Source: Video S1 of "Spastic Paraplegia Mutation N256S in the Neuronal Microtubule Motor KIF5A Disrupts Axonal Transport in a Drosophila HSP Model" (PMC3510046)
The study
The authors make flies that express Drosophila kinesin heavy chain (Khc) carrying N262S, the equivalent of the human KIF5A mutation N256S, in an otherwise wild-type background. They test its effects on behaviour, axons and neuromuscular junctions.

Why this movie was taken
It is part of the basic description of larval behaviour in the model. One 4-day-old third-instar (L3) larva, expressing Khc N262S in motoneurons through the D42-Gal4 driver, is filmed at 25°C. Companion movies show larvae expressing wild-type Khc, alone or together with N262S. According to the methods, single larvae were placed on a thin slice of apple juice agar and filmed with a camera on a stereomicroscope at 30 frames per second. This is a single panel in ordinary light; there is no fluorescent marker, and colours report nothing specific. The movie is shown at 30 fps; many stored frames are duplicates. No clock or scale bar is visible in the frames supplied.

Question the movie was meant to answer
How does a larva expressing this mutant Khc in its motoneurons move, and which parts of its body move?

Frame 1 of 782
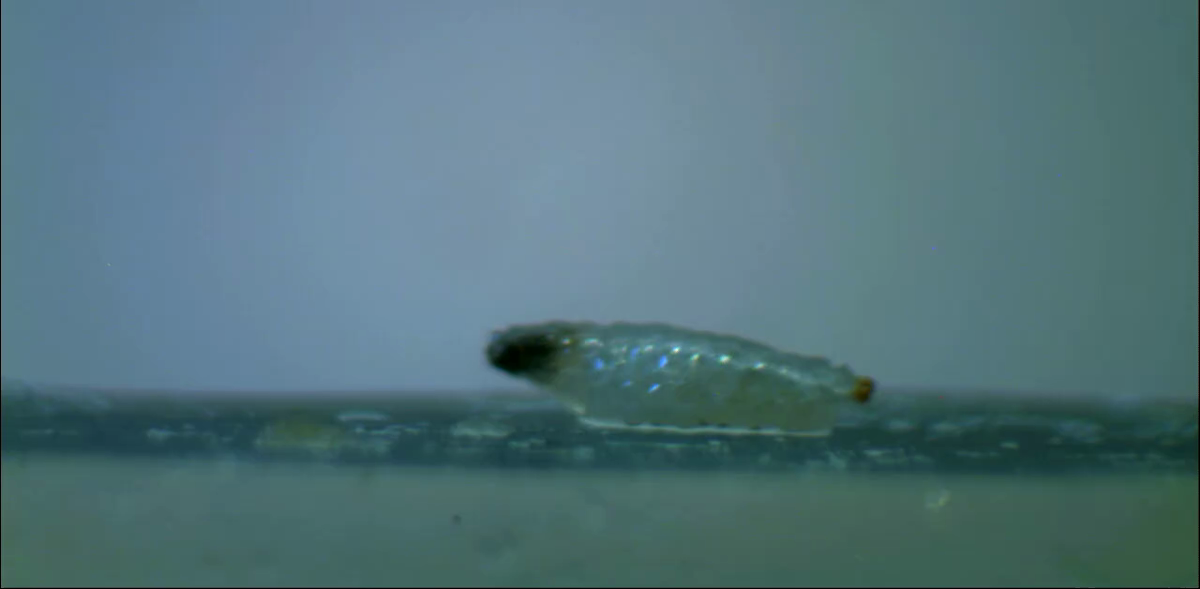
A third-instar larva crawls by passing waves of body-wall muscle contraction from tail to head, while its ventral denticle belts grip the substrate. Each segment's muscles are driven by glutamatergic motoneurons whose cell bodies sit in the ventral nerve cord, near the front. Axons to the posterior segments are therefore the longest, and their terminals depend most on kinesin-1 carrying synaptic components and mitochondria outward. Khc works as a dimer, so N262S subunits could pair with wild-type Khc and impair the shared motor. In other Khc mutants, poor transport causes posterior weakness and a rhythmic tail flip, thought to arise when ventral muscles fail more than dorsal ones. The movie tests whether the mutant protein, made in motoneurons beside normal Khc, produces such a regional defect.

Here the larva rests its mid and posterior abdomen on the agar, where small dark ventral marks are probably denticle belts, and holds its front end clear of the surface. The dark cephalopharyngeal skeleton marks the head, and the brown posterior spiracles mark the tail, which is not curled upward. Anterior muscles are probably holding the head up, but one frame cannot separate a brief lift from a sustained posture, or show whether the posterior muscles work.

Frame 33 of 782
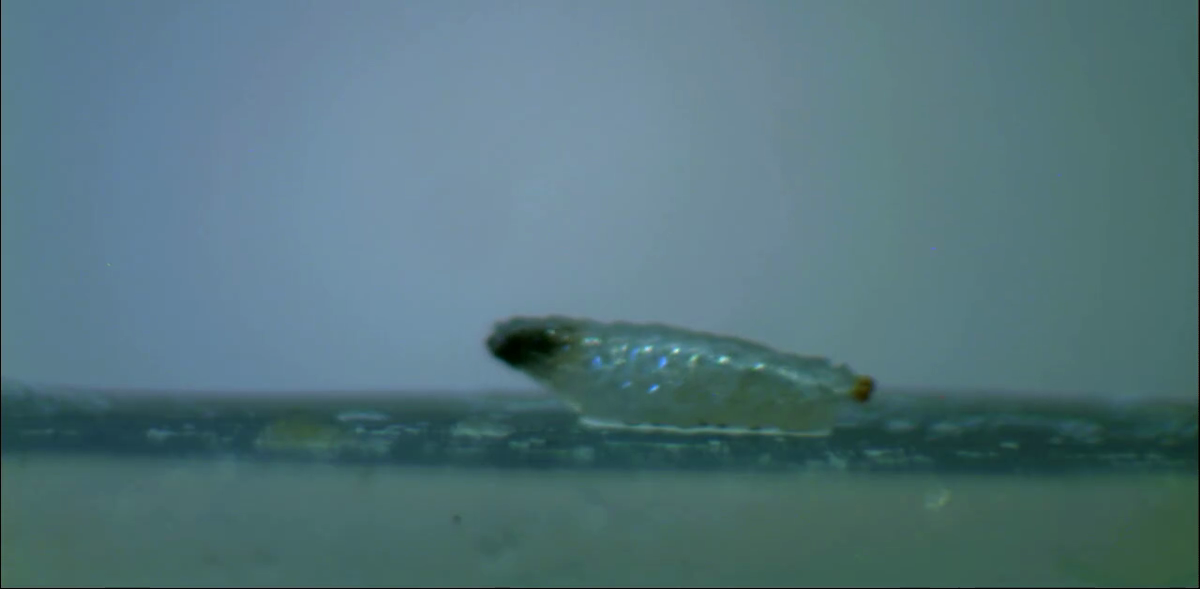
The larva keeps its front end raised for the whole second or so and tips it slightly higher, so the lift is a held posture, not a passing bob. The rise is slow and smooth: the head and thorax tilt upward while the ventral contact with the agar and the posterior spiracles stay in place. The thoracic dorsal longitudinal muscles are probably shortening a little more, bending the fluid-filled body upward against the resting abdomen, which serves as a base. If so, motoneurons with short axons to the anterior segments can still sustain muscle tension despite the N262S Khc.

No contraction wave travels along the abdomen and the larva does not advance. Wild-type larvae also pause and raise their heads to explore, so a still abdomen over one second fits an ordinary pause as well as posterior weakness. The tail shows no upward flip so far.

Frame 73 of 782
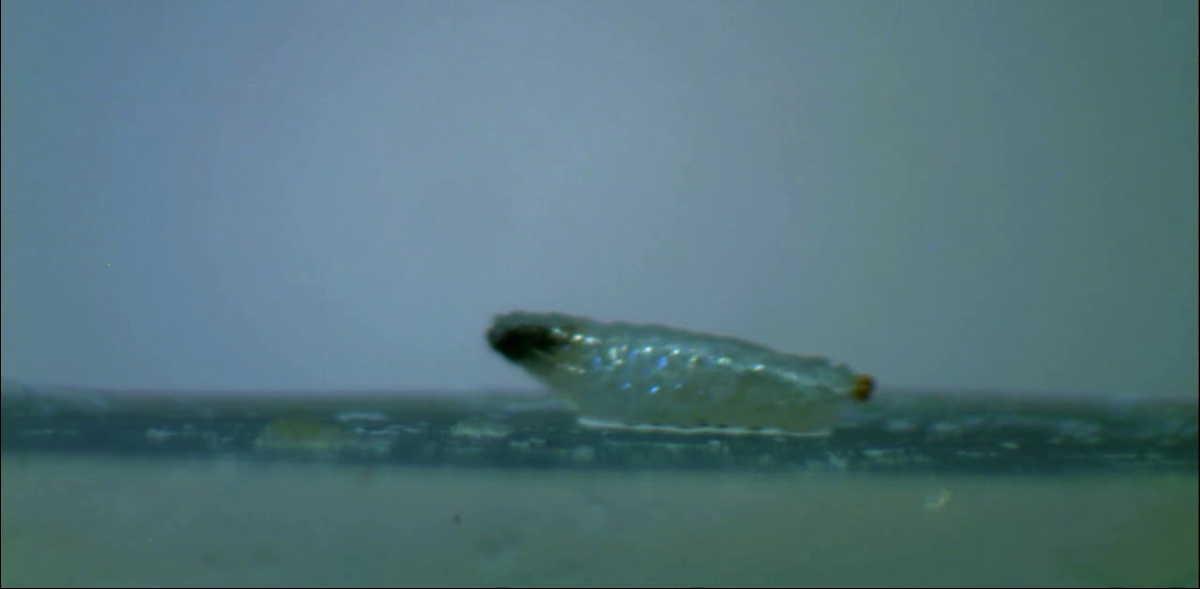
The larva still holds its front end off the agar and, over another 1.3 seconds or so, tilts the head and thorax up only slightly more. The rise is slow and creeping, with no rebound, so the anterior body wall is probably under sustained, slightly increasing dorsal tension, not the phasic contraction of a peristaltic stroke. An alternative is that opposing ventral muscles are slackening while dorsal tone stays constant. This would also bend a pressurised body upward, so the lift alone does not prove that the anterior muscles are at full strength.

The abdomen keeps the same ventral contact with the agar, and the posterior spiracles stay where they were. No segment visibly shortens in sequence, and the tail does not flip. The stillness has now lasted more than two seconds, which still fits an exploratory pause. Only an attempted crawl would show whether the posterior segments, with the longest axons, can contract.

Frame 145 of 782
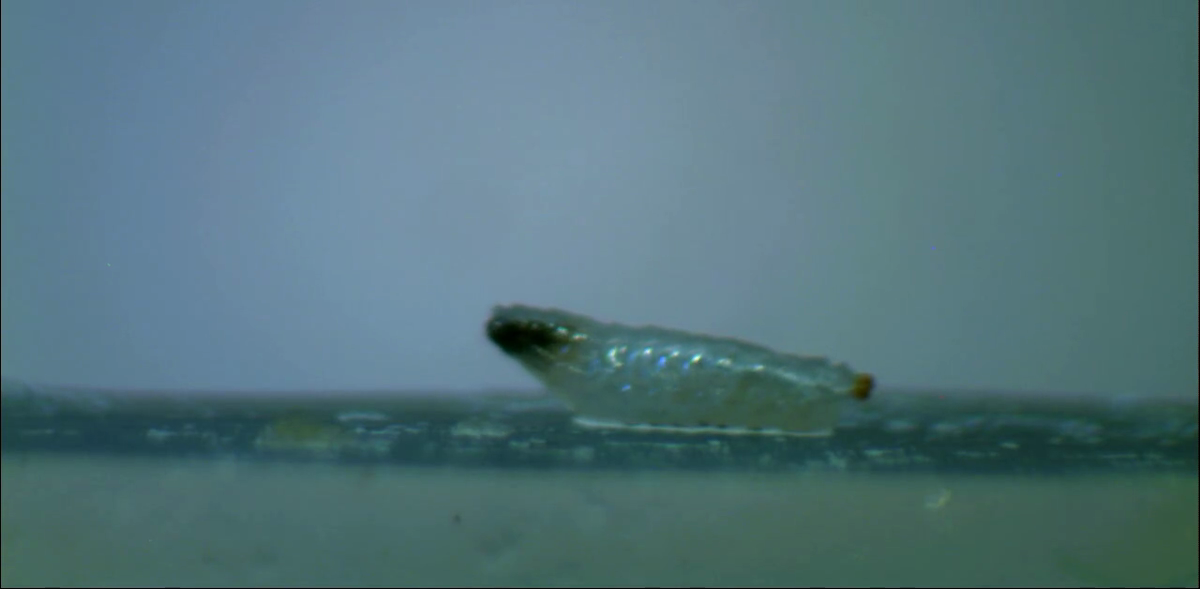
The larva keeps its front end cantilevered off the agar for another 2.4 seconds, and the head and thorax continue to creep upward by a small amount without dropping back. Nearly five seconds of slow drift in one direction points to tonic rather than rhythmic muscle activity. Motoneurons to the anterior segments are probably firing steadily, while the central circuits that launch crawling waves stay quiet or their output fails to move the abdomen.

The abdomen keeps its ventral contact and the posterior spiracles barely move, so there is still no stride and no tail flip. The head neither sweeps from side to side nor probes the agar, as wild-type larvae often do when they pause to explore. This makes an exploratory pause somewhat less convincing, although a freeze after handling could look the same. The held posture alone cannot tell reduced motor drive from weak posterior neuromuscular junctions.

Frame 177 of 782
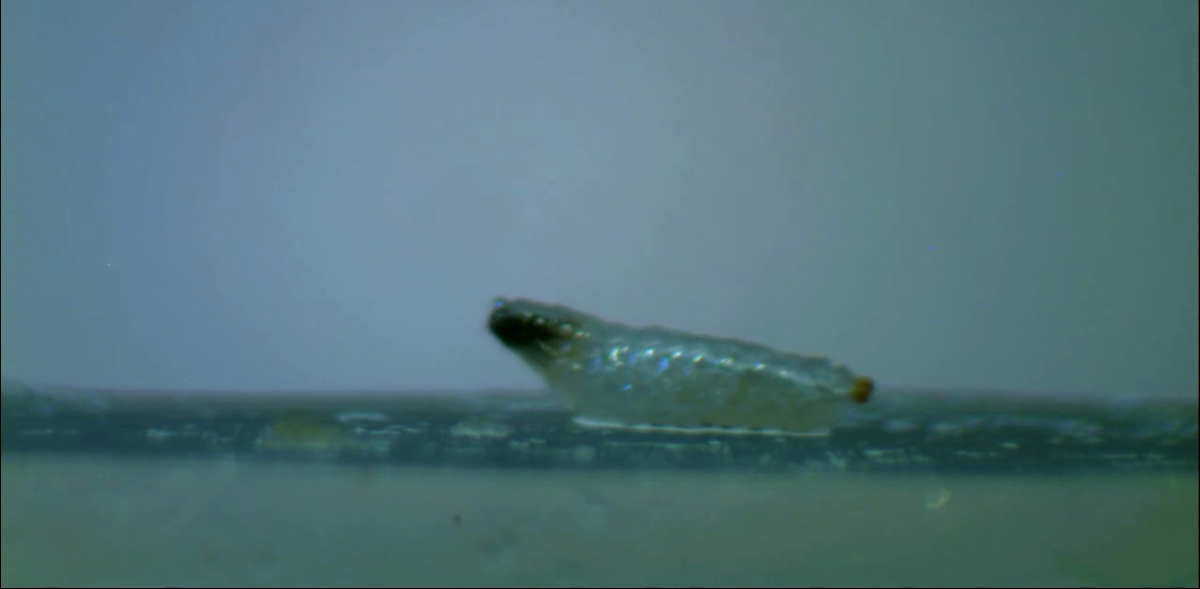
The larva now bends its head and foremost segments upward more distinctly, after only a slow drift through roughly the first half of this second. The head tip rises by about 2% of body length and rotates slightly back, while the dorsal outline steepens just behind it. Dorsal muscles of the thorax are probably shortening under a fresh burst of motoneuron firing. Passive slackening of the ventral muscles is less likely to start after such a pause, though it is not excluded. The rise thus comes partly in steps, so my earlier picture of purely tonic drift was too simple.

The movement is not confined to the front. As the head goes up, the posterior spiracles sink by just under 1% of body length, and the dark ventral marks of the mid-abdomen, probably denticle belts, start to slide rearward while the foremost belts on the agar stay put. Body fluid pushed back by the shortening thorax would move the mid-abdomen and tail this way, and so would weak contraction of abdominal muscles. The ends of the ventral contact hardly move, so there is no stride or tail flip after nearly six seconds, but the abdomen cannot be called motionless.

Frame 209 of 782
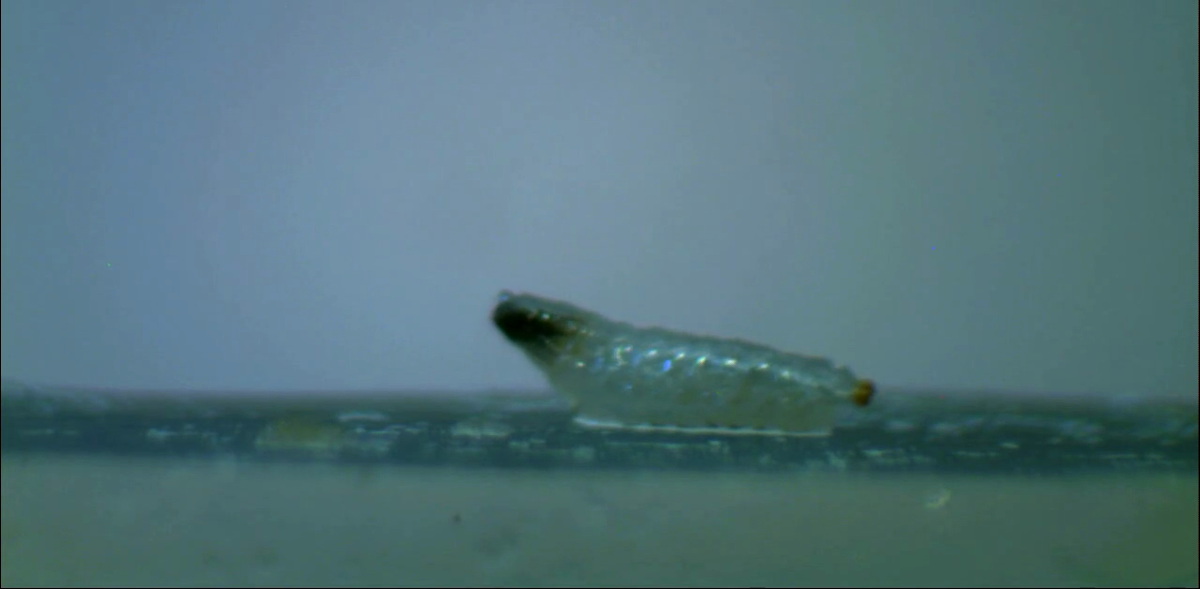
The larva goes on bending its head and thorax upward for about another second, more slowly than at the start of the step, and its abdomen yields rearward at the same time. The head tip rises and draws slightly back in small increments, while the dorsal outline behind it becomes more concave. Shortening on the dorsal side of the thorax would produce this pattern, probably through sustained motoneuron firing that keeps recruiting tension. A single brief burst should have peaked and fallen back by now, so "fresh burst" in my last note is better read as a step up in steady drive.

The denticle belts of the mid-abdomen have now slid rearward by about 3% of body length since the step began, while the foremost belts on the agar and the rear edge of the contact stay where they were. The belly therefore stretches in front and is compressed behind. The posterior spiracles sink further, to nearly 2% of body length below their earlier height, the opposite of a tail flip. Fluid displaced from the thorax is probably loading the posterior segments, although a weak backward-going contraction would look similar. The anchors at both ends hold, so the larva does not step.

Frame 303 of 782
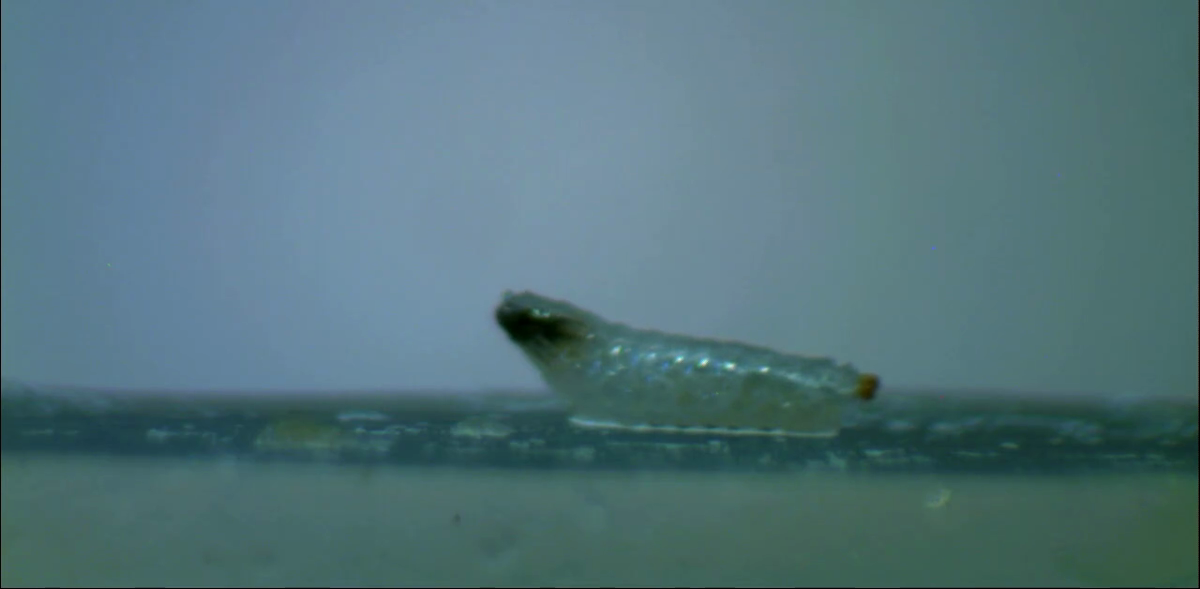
The larva's tail now recovers from its dip, while the head almost stops rising. Over about three seconds the posterior spiracles climb back to the height they had before the last rearing step, but they end about 1% of body length farther rearward. The rear edge of the ventral contact extends backward by about 2%, and the front edge creeps forward by less than 1%. The belts in the mid-abdomen keep their new rearward position while those nearer the tail go on shifting back. The displacement that began under the thorax and mid-abdomen is thus spreading slowly into the last segments. Redistribution of body fluid in a slack posterior body wall would be this slow, and dorsal tone in the last segments could then lift the tail.

Because the tail only regains its former height, this is not yet evidence of abnormal elevation. In the last third of a second the head tip starts to pull in and the bump at its end becomes less distinct, probably as head-segment retractors shorten. After about ten seconds there is still no stride.

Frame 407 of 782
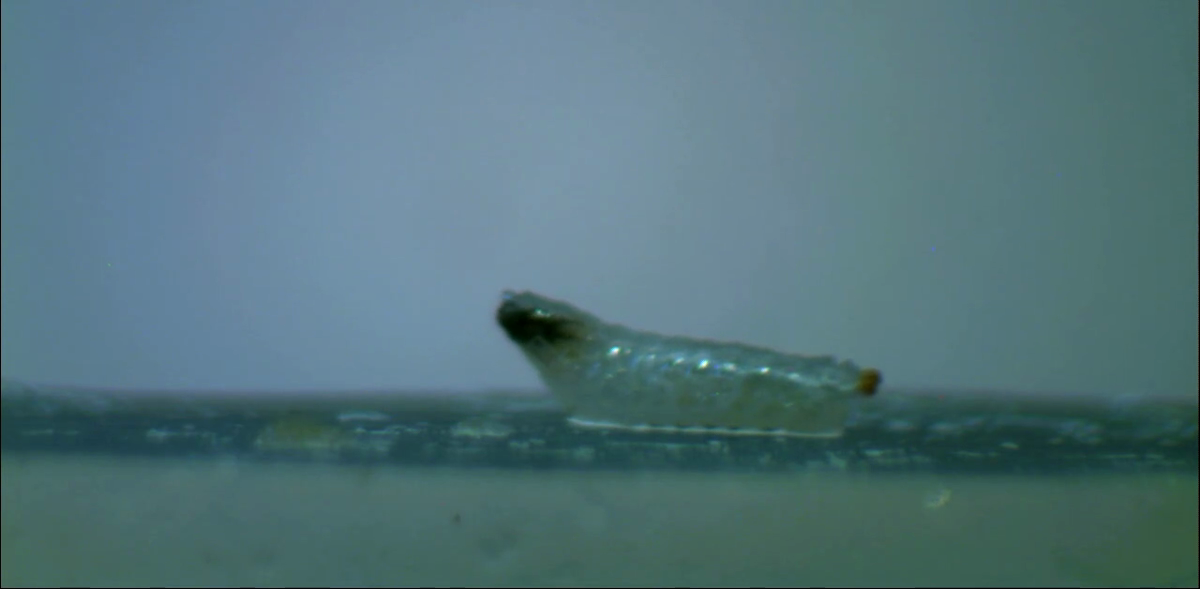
The larva now moves the tip of its head in and out while the thorax holds its lift and the tail keeps creeping upward. The pull that had just begun deepens within the first third of a second, with the dark mouthpart tissue starting to separate into two masses, and the tip is out again about a quarter of a second later. After nearly three seconds of hold, a second, smaller pull draws the tip back and is already reversing at the end. Head-segment retractors and cephalopharyngeal muscles are probably shortening briefly, with body pressure pushing the tip out again. Some anterior motor units therefore produce phasic output as well as tone.

The posterior spiracles rise by a little over 1% of body length, now above their height at any earlier moment, and the rear edge of the ventral contact extends slightly, without a pulse or rebound. Since the thorax does not rise with them, this elevation is not simply a by-product of rearing. Dorsal tension against weaker ventral tone in the last segments would explain it, as would slow redistribution of body fluid. It is far too small and slow for a tail flip. After more than thirteen seconds without a stride a brief pause looks less likely, and the head movements argue against a complete freeze.

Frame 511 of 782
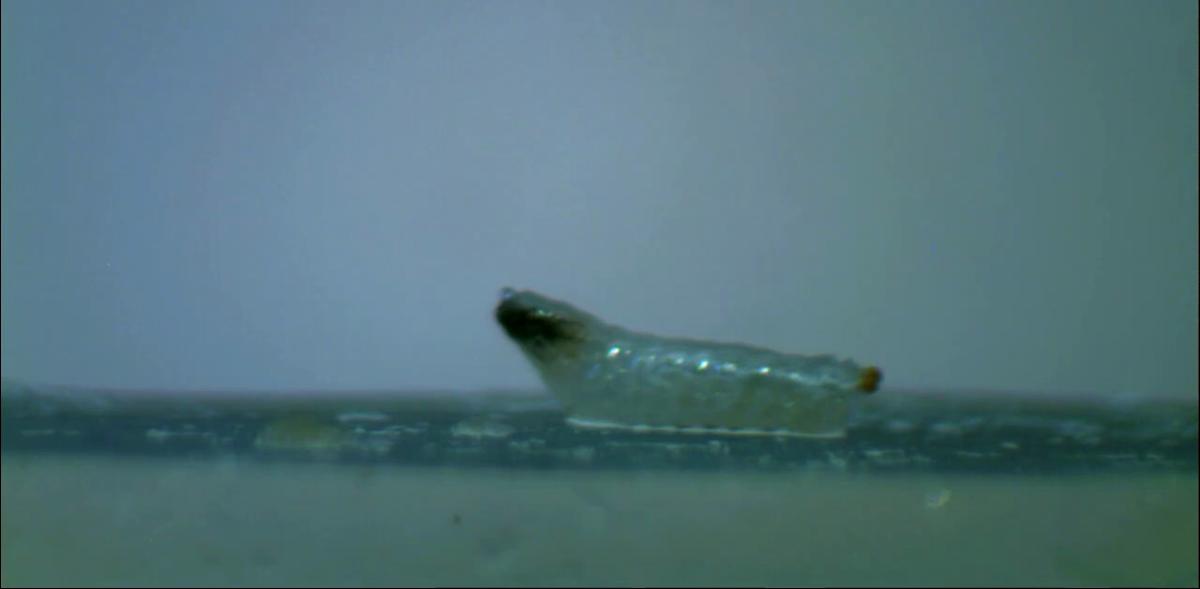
The larva pulls in the tip of its head twice more and extends it each time, while the rest of the body holds its posture. The first pull, about a second and a half in, is the deepest so far: the tip draws back and dips, the bump at its end disappears from view, and the dark mouthpart tissue splits into two masses. It is out again within about a quarter of a second. The second, just over a second later, is shallower and builds over roughly half a second before it reverses. The recording refreshes only about four times a second, so the true speed of these contractions is not resolved. Retractors of the head segment and cephalopharyngeal muscles probably shorten in each pull, and internal pressure then pushes the head out.

Together with the earlier pulls, this makes an irregular series with gaps of one to three seconds. Nothing reaches the agar, so it is not feeding. The abdomen does not join in: no segment shortens in sequence. The posterior spiracles creep up by less than 1% of body length and the rear edge of the contact lengthens slightly, so the tail drift is slowing. After seventeen seconds, head motor units are clearly active, but without an attempted stride posterior weakness remains unproven.

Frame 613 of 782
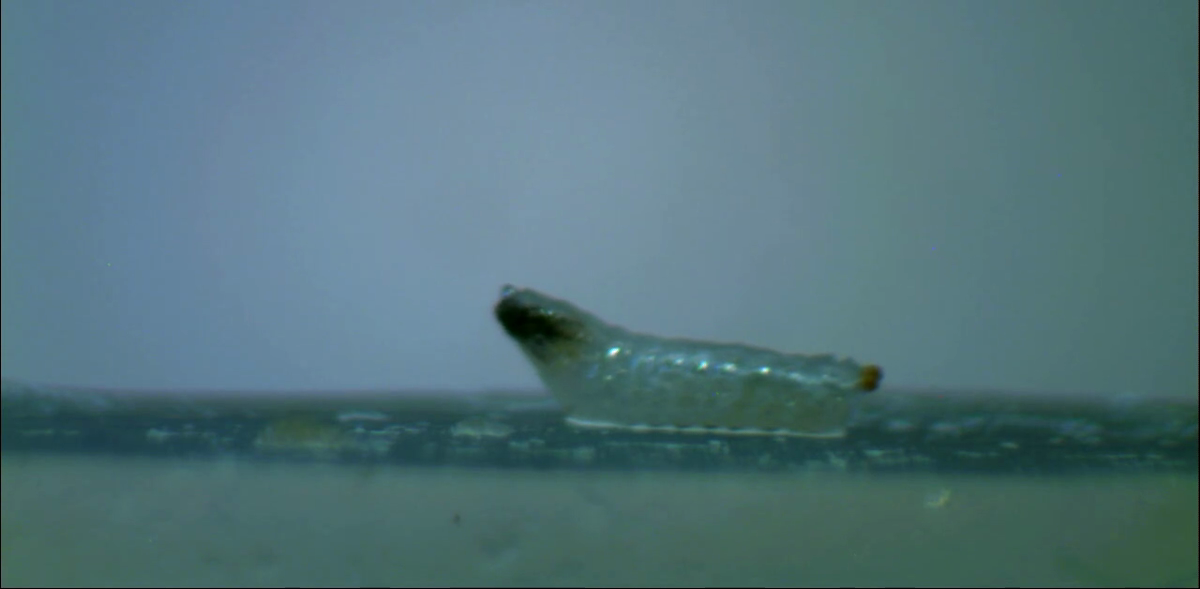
The larva continues its series of head pulls, twice more in about three and a half seconds, while its thorax and abdomen hold still. The tip draws back after about two-thirds of a second and again after a little over two seconds. Each time the bump at its end fades and the dark mouthpart tissue begins to separate, and each time the tip is out again within roughly half a second. The recurrence points to repeated bursts in the motoneurons of the head, too irregular to call a rhythm. In other larvae the pattern generators for mouth-hook and head-tilting movements lie in the suboesophageal zone, ahead of the ventral nerve cord (PMC4529123). If similar circuits act here, these movements say little about whether the crawling circuits are active.

The head and thorax stay raised with the same dorsal dip, which fits steady anterior muscle tone against internal pressure. The posterior spiracles rise by a last trace and then hold, as does the ventral contact, so the slow tail elevation has stopped. A plateau without rhythm fits a balance of tone, pressure and contact with the agar, and not a developing tail flip. After about twenty seconds without a stride, silent crawling circuits and failing posterior neuromuscular output both remain possible.

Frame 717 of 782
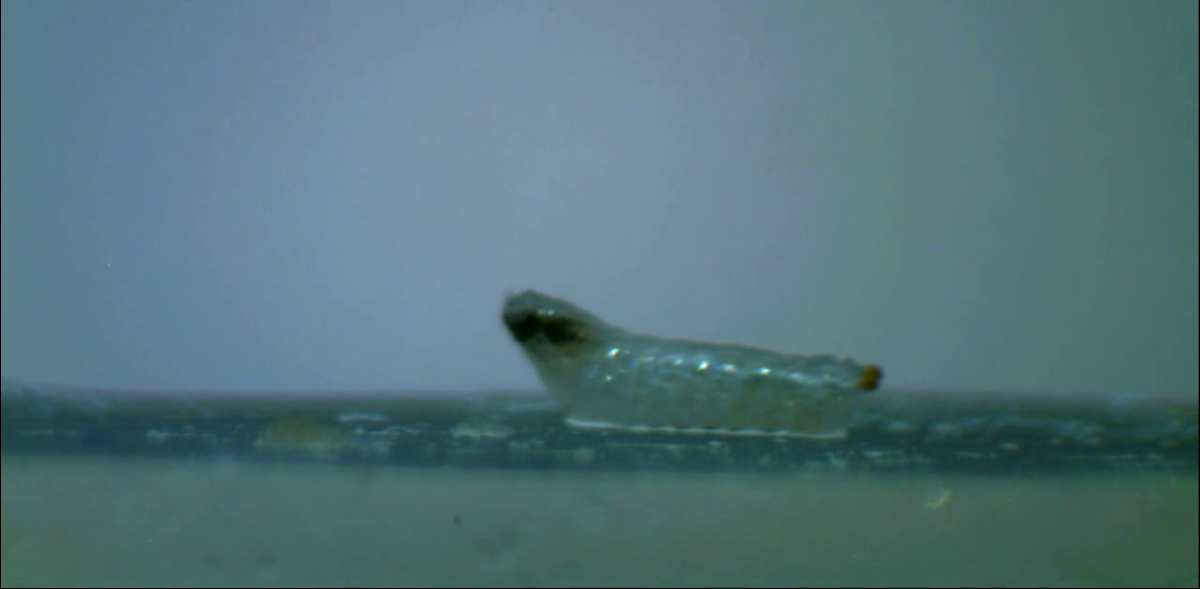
The larva starts pulling in its head tip again after a little over a second and a half of near stillness. The first pull is deep: the small bump at the tip, probably the anterior sense organs, is largely drawn in or turned out of view, and the dark mouthpart tissue splits into two masses. The tip is out again after about half a second. About a second later it is drawn in just as far, and it is still withdrawn at the end. Head-segment retractors and cephalopharyngeal muscles are probably shortening, with body pressure pushing the tip out after the first pull. These are among the deepest pulls so far, but their spacing stays irregular, so this still does not look like a feeding rhythm.

The thorax stays raised. The posterior spiracles are steady until the second pull, when they rise by a trace, and the abdominal belts and ventral contact barely shift. After nearly twenty-four seconds the clearly phasic output is in the head, and the abdomen has shown only slow displacement. Repeated head movement makes a complete freeze unlikely and is compatible with a posterior deficit, but does not show whether posterior synapses fail or crawling circuits are simply silent.

